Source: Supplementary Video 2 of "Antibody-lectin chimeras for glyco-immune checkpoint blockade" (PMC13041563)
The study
The authors build chimeric molecules that join a tumour-targeting antibody to the glycan-binding domain of an immune lectin receptor such as Siglec-7, and test in culture and in mice how they affect the response of immune cells to cancer cells.

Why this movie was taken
It is one of three matched movies of the phagocytosis assay, each with a different treatment; this one has trastuzumab, the parent antibody against HER2 (25 nM is the assay's standard dose). Primary human macrophages were plated first, then SK-BR-3 breast cancer cells (HER2-positive) were added at about two per macrophage. Only the SK-BR-3 cells were stained, with pHrodo red, a pH-sensitive dye that fluoresces red in acidic compartments such as phagosomes. Single panel: phase contrast (grey) with red fluorescence overlaid, 10x objective, IncuCyte. Images were taken hourly; the printed clock runs from 0 to 5 h. Scale bar 400 µm; field 1.75 x 1.29 mm.

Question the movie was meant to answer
With trastuzumab present, are the SK-BR-3 cells taken up by macrophages over 5 h, and to what extent?

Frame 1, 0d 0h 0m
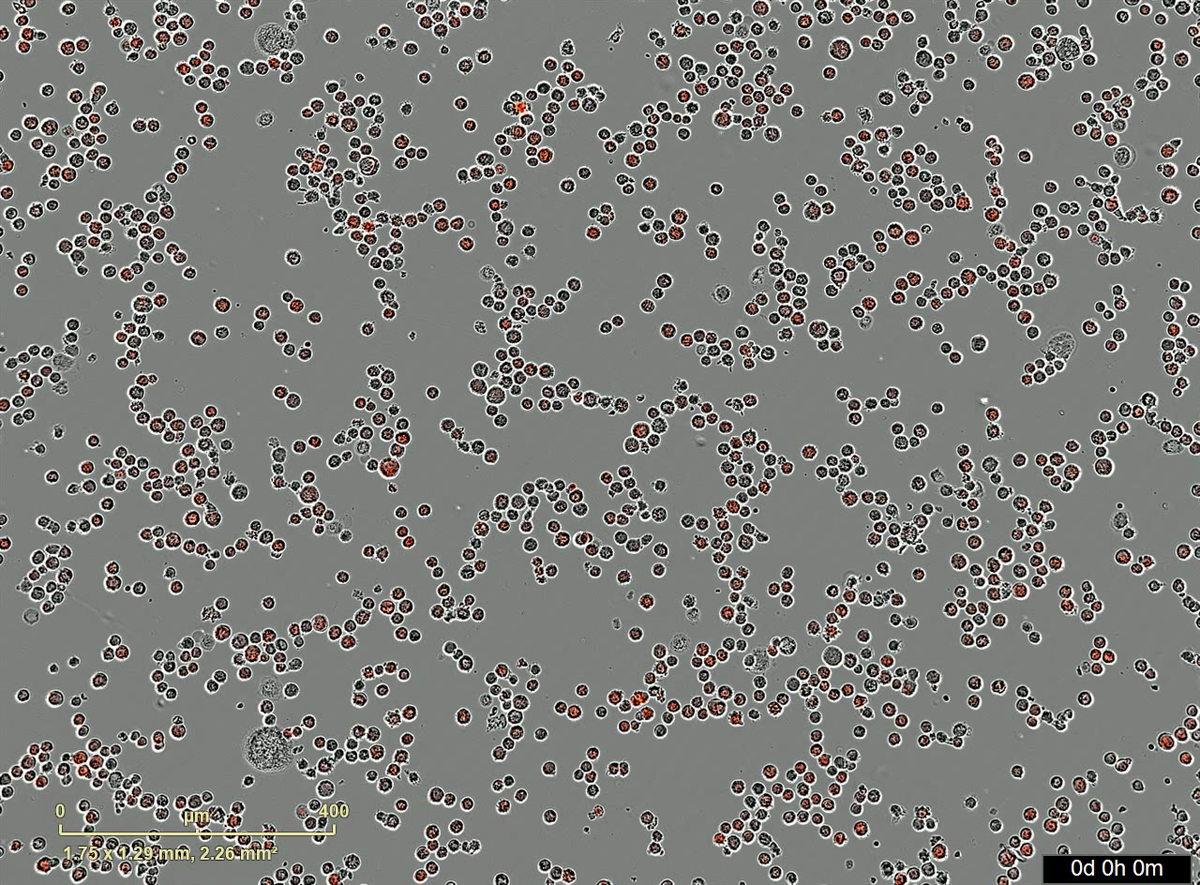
The system is antibody-dependent phagocytosis. SK-BR-3 cells carry abundant HER2, which trastuzumab coats, leaving its Fc tails for Fcγ receptors on the macrophages. In macrophages generally, clustering of these receptors activates Syk and drives actin to push a membrane cup around the target. The sealed phagosome then acidifies through its proton pumps and fuses with lysosomes. Sialic acid-bearing glycans on the tumour cell can oppose this through inhibitory Siglecs on the macrophage, a brake that trastuzumab alone does not block. The movie therefore tests how much uptake Fc engagement achieves with that brake in place.

At time zero the co-culture appears freshly assembled. Most cells are round, refractile and barely spread, lying singly or in chains and loose clusters, so many already touch potential partners. pHrodo is weak and patchy in many round cells, which identifies these as SK-BR-3. This is probably baseline dye fluorescence plus the cancer cells' own acidic organelles; the few brighter cells could be heavily loaded, dying or engulfed early. Unlabelled small, irregular cells and flatter granular ones are probably macrophages, and the largest, about 70 µm across, may be a multinucleated giant cell. Contact alone does not show engulfment, so uptake must be judged by pHrodo brightening above this baseline.

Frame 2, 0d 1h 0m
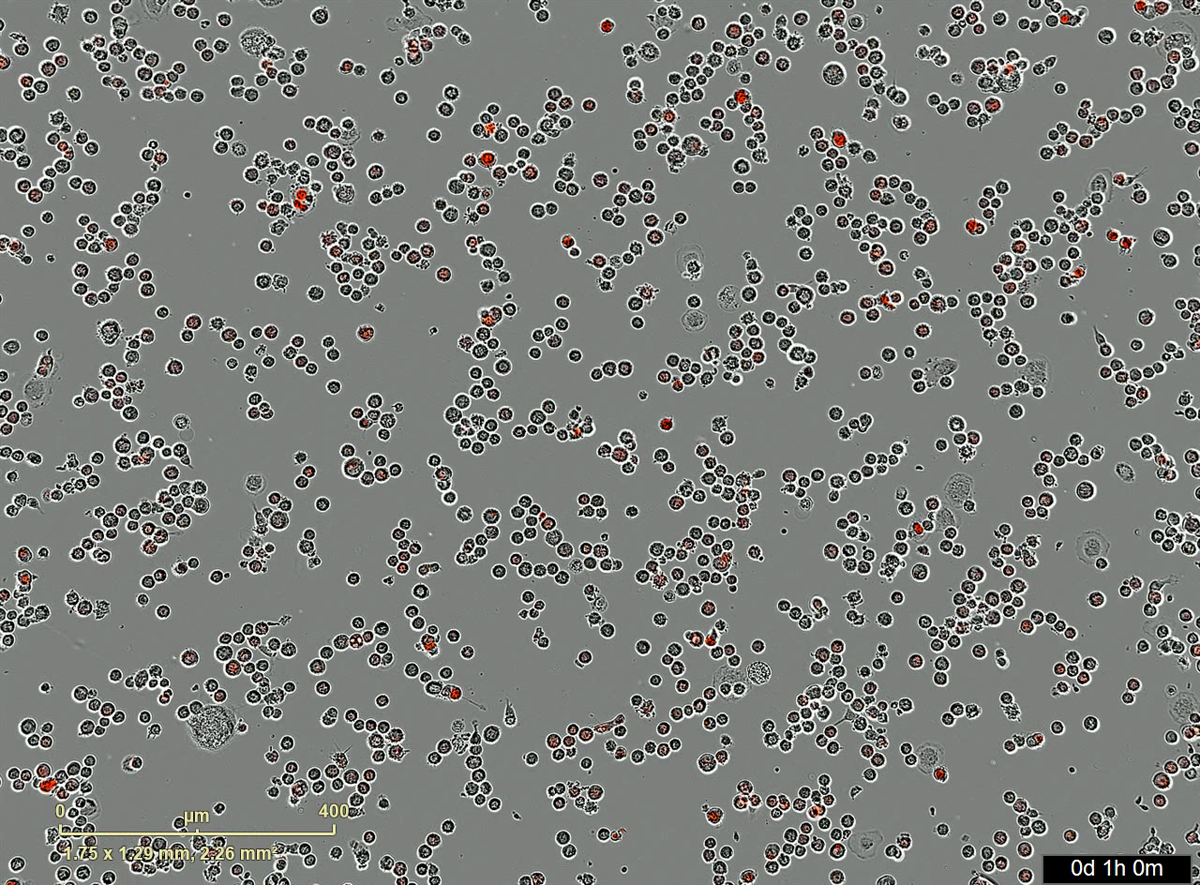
Phagocytosis has probably begun in a small minority of pairs. Roughly two dozen cells or cell pairs now show intense, compact pHrodo signal, well above the time-zero level, and many sit against irregular or protrusion-bearing cells that are probably macrophages. The clearest is a two-lobed bright mass on a ragged, granular cell that has a thin spread margin. This fits trastuzumab-driven engulfment followed by phagosome acidification, which in macrophages generally takes minutes to tens of minutes. A few bright cells are round and isolated, so dying SK-BR-3 cells remain an alternative, and rearrangement over the hour prevents pairing each with its earlier self.

Most SK-BR-3 cells have instead dimmed while staying round and refractile, and the weak signal across the field has fallen by about 60%. Their diffuse baseline was therefore transient, perhaps because intracellular pH recovered after handling or loose dye was lost; warming could also weaken fluorescence. Total signal would thus understate early uptake.

The probable macrophages are attaching and becoming active: several now extend spikes or tapered tails and others flatten, consistent with actin-driven spreading that lets them reach targets. The giant cell keeps the thin margin it already had at 0 h and now touches a few round cells without gaining pHrodo.

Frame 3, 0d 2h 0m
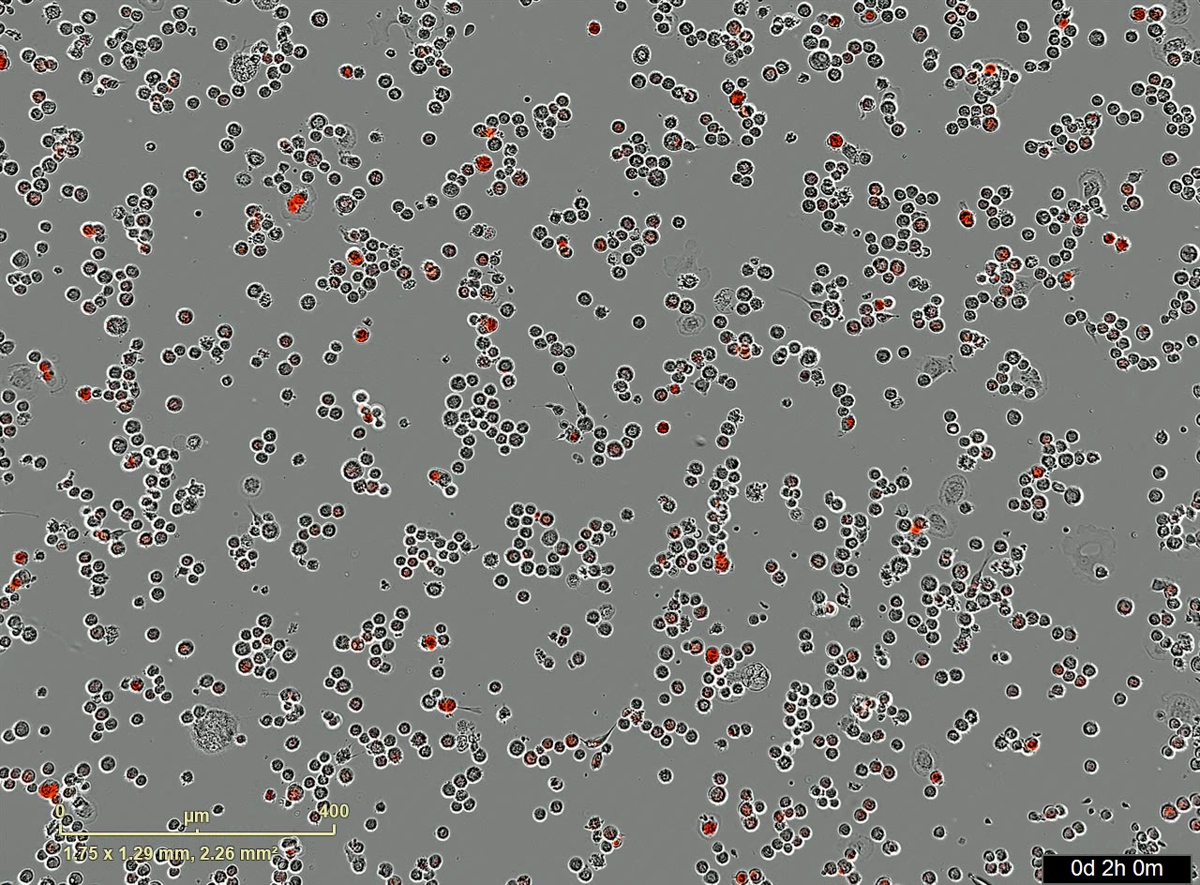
Uptake has accelerated, by recruitment of new macrophage–target pairs and by brightening of those already engaged. Strongly pHrodo-bright sites now number about 45, up from about 25, with new ones appearing inside clusters where targets and macrophages touch, and the intense signal has roughly doubled. Nearly all the bright sites from 1 h can be followed; over half have gained clearly in signal and none has faded much, as expected if phagosomes are still acidifying around retained cargo. The best-supported cases are lobed bright masses within the outlines of flattened, granular cells, probably macrophages holding one or more SK-BR-3 cells: one macrophage has spread a broad circular sheet around the pair of lobes it already carried at 1 h, and a second now holds its cargo beside a thin sheet. A spiny cell also has pHrodo signal in its body, suggesting ingested material, though overlap with a target cannot be excluded at 10x.

Probable macrophages are also extending further: some send long, thin processes, one apparently reaching a round cell, and others spread broad, thin sheets. This should increase encounters with opsonised targets, although trastuzumab need not be what drives it.

Most SK-BR-3 cells remain round, dim and uneaten. One small, isolated bright cell is unchanged since 1 h with no visible partner, so it is more likely dying than engulfed.

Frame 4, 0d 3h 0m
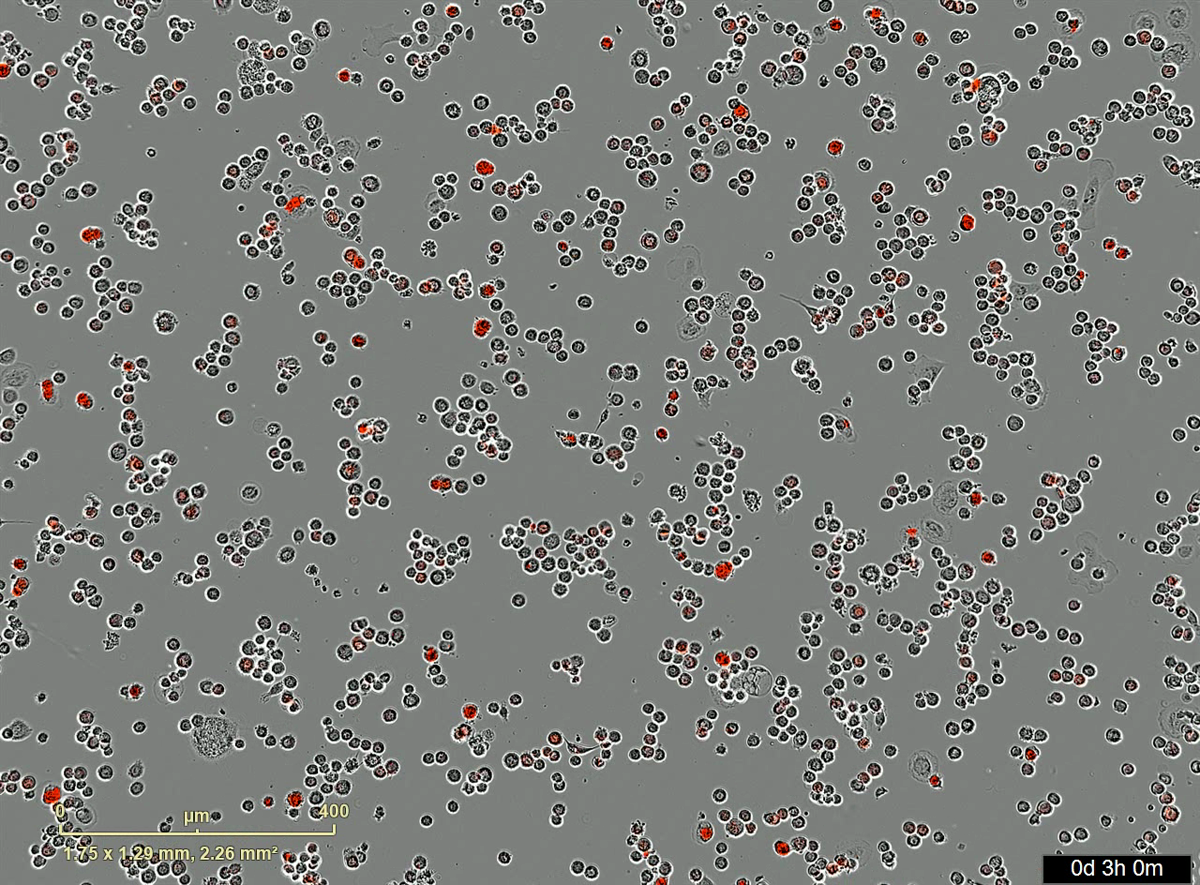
Engulfment is still progressing but more slowly than over the previous hour, and roughly half of the sites that were already pHrodo-bright have gained signal. Strongly bright sites have risen modestly, to a little over fifty, and the intense signal by about a third. At least two that were single spots beside a dim neighbour are now two-lobed bright masses within what looks like one outline. This would fit a macrophage taking in a second SK-BR-3 cell, or one target breaking up in its phagosome; hourly images cannot separate these. Several bright cells have ragged, spiky margins unlike the smooth SK-BR-3 outline, suggesting cargo-filled macrophages.

Most bright sites persist from 2 h, consistent with cargo held in stable acidic compartments. The macrophages probably differ in appetite: the giant cell and several well-spread cells remain almost free of pHrodo despite nearby targets. A large unlabelled cell touching a spread macrophage has meanwhile swollen into a thin-walled, vacuole-filled sphere without pHrodo, which could be a dying or vacuolated macrophage. Most SK-BR-3 cells are still round and dim, so contact often fails to lead to detectable uptake. Weak Fcγ receptor triggering, Siglec inhibition or macrophage heterogeneity could each explain this; the movie does not distinguish them.

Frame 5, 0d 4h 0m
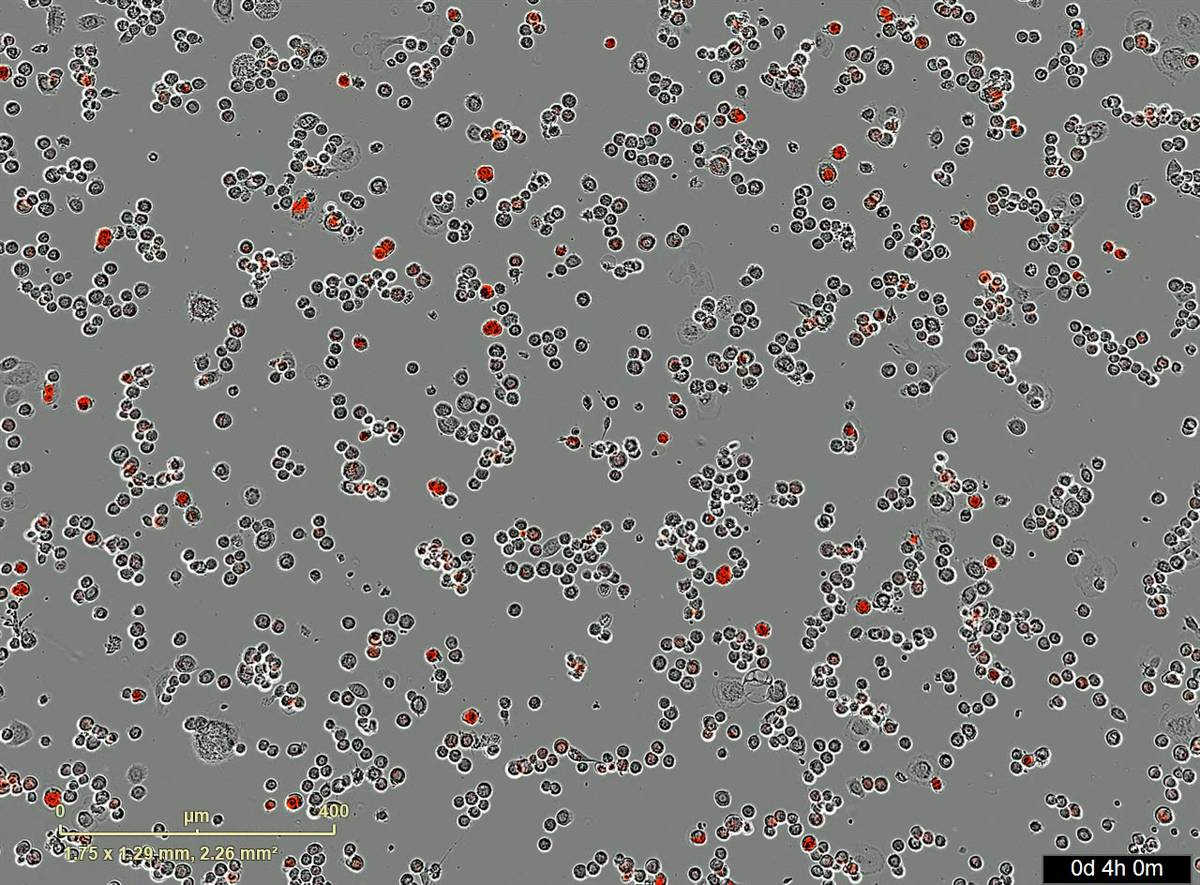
Uptake is slowing toward a balance between new acidification and loss of signal. Strongly pHrodo-bright sites remain a little over fifty, because about fifteen newly bright sites are offset by a similar number that fade or can no longer be matched, and the intense signal has risen only about a tenth. Some engagements clearly mature. In one pair that had a single strong lobe at 3 h, both lobes are now bright and the unit has separated from its cluster, as expected if a macrophage has acidified its cargo and moved off with it, although a loosely attached doublet could also have been displaced. Nearby, a ring-like cell with faint central signal now has a bright core, consistent with an enclosed target acidifying, and elsewhere a dim round cell has become bright and spiky-edged.

The flattened granular cells still hold their bright masses, supporting stable phagolysosomal retention. A few clustered sites have dimmed, perhaps through cargo degradation or shifting focus.

A round, spiny cell, probably a macrophage, has spread into a ragged sheet with only trace signal, and the giant cell remains almost free of pHrodo. Spreading is therefore not enough for detectable uptake, and most SK-BR-3 cells remain uneaten.

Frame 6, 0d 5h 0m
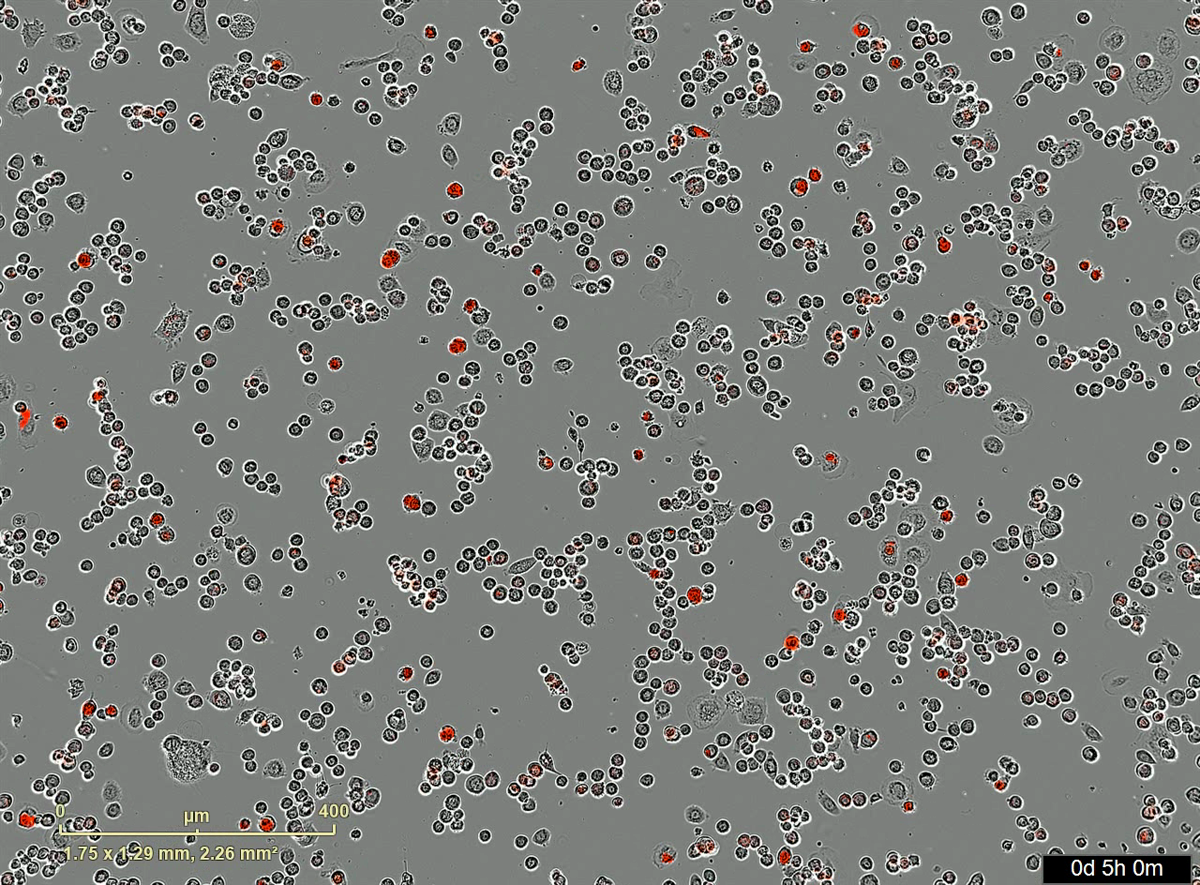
Engulfment ends the movie at a plateau, while many macrophages flatten and some cargo-bearing ones reshape. Strongly pHrodo-bright sites remain near fifty, total intense signal has stopped rising, and most SK-BR-3 cells are still round and dim. Many more cells are now flat, almond-shaped or spread into thin sheets, probably macrophages adhering firmly, yet most of these carry no clear pHrodo.

The firmest sign of internalisation is that pHrodo now follows macrophage-like shapes. One bright round cell has become spindle-shaped, another signal sits in a newly spread cell, and one flattened granular cell has elongated with its bright mass drawn into a crescent. The ring-like cell has spread into a ragged sheet around a round compartment with a bright core, while the macrophage with the broad circular sheet has drawn that sheet in around its cargo. This suggests cytoskeletal remodelling that deforms or repositions acidic phagosomes. The two-lobed unit that left its cluster has travelled roughly 50 µm relative to its surroundings and now abuts a spread, granular cell. It may be a motile macrophage carrying cargo, but it shows no leading sheet of its own, so displacement or capture by its neighbour is also possible.

Some acidification continues: a faint cell in a chain has brightened. A bright cell with a tapered tip has also moved in beside an existing bright–dim pair, whose dim member stays dim. The giant cell still lacks clear pHrodo despite attached cells. Trastuzumab is therefore compatible with limited uptake over 5 h, but its contribution, and any Siglec restraint, require the matched treatments.

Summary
Trastuzumab bound to HER2 on SK-BR-3 cells offers Fc tails to macrophage Fcγ receptors. From other work, receptor clustering drives an actin-based cup that seals into a phagosome, and this acidifies, brightening pHrodo. At 0 h the cells were mostly round, many already touching, with weak, patchy pHrodo in the SK-BR-3 cells. By 1 h that baseline had largely faded, while about two dozen cells or pairs had become intensely bright, often beside probable macrophages. Uptake rose fastest between 1 and 2 h, when bright sites reached about 45 and intense signal doubled. Sites reached a little over fifty at 3 h, then levelled off through 5 h as new brightening was offset by fading. Many sites persisted for hours, and some became two-lobed, consistent with retained acidic cargo and perhaps second targets. Probable macrophages meanwhile extended processes and, by 5 h, many had flattened. Some pHrodo then followed elongated or spread cell shapes. Most round cells stayed dim.

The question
Some SK-BR-3 cells are very probably taken up: intense pHrodo appears above the 0 h baseline by 1 h, persists for hours, and lies inside macrophage-like outlines from 2 h. The extent is limited, with roughly fifty strongly bright sites among some 700 to 800 cells, so perhaps a tenth of the targets at the plated ratio. That fraction is uncertain because dim targets and round macrophages look alike, one site may hold several targets, and some isolated bright cells may be dying. Weakly acidified cargo, or small bites of membrane that carry no pHrodo (PMC12716991), would be missed. Alone, the movie cannot show how much uptake trastuzumab causes. In the matched movies, the same measure stays at about ten or fewer sites with Siglec-7-Fc and exceeds one hundred with T7 AbLec from 2 h. Trastuzumab therefore gives an intermediate response, about five times the Siglec-7-Fc level and under half the T7 level. These are single fields, Siglec-7-Fc is not an untreated control, and neither comparison by itself proves Siglec restraint.

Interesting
First, the giant cell stays almost free of pHrodo for 5 h despite attached cells, and many well-spread cells do too, whereas many bright cells are round. Spreading and appetite may mark different macrophage states, or eating may cause rounding. Large size alone need not prevent uptake, since a large cell in the T7 AbLec movie fills with pHrodo. The pattern is moderately clear, the cause speculative. Macrophage labelling with Fcγ receptor and Siglec staining, plus faster tracking, would test this.

Second, bright sites level off after 3 h although uneaten cells remain nearby. Macrophages that have eaten antibody-coated lymphocytes lose most of their Fcγ receptor-driven appetite, with loss of surface receptor (PMC13111440), so a responsive subset may be spent; loss of signal may instead balance new uptake. The T7 AbLec movie also flattens, but at more than twice the number of sites, so if the macrophages are comparable the culture's capacity was probably not exhausted here. Adding fresh, differently labelled targets at 3 h would help separate these.

Third, SK-BR-3 baseline pHrodo fades by about 60% within the first hour. It also fades in both matched movies, so trastuzumab is not needed for it. Intracellular pH recovery, dye loss or warming could explain it, and total fluorescence would then understate early uptake. I am confident of the fading, not the cause. Target-only wells with a pH-insensitive second dye would test it.

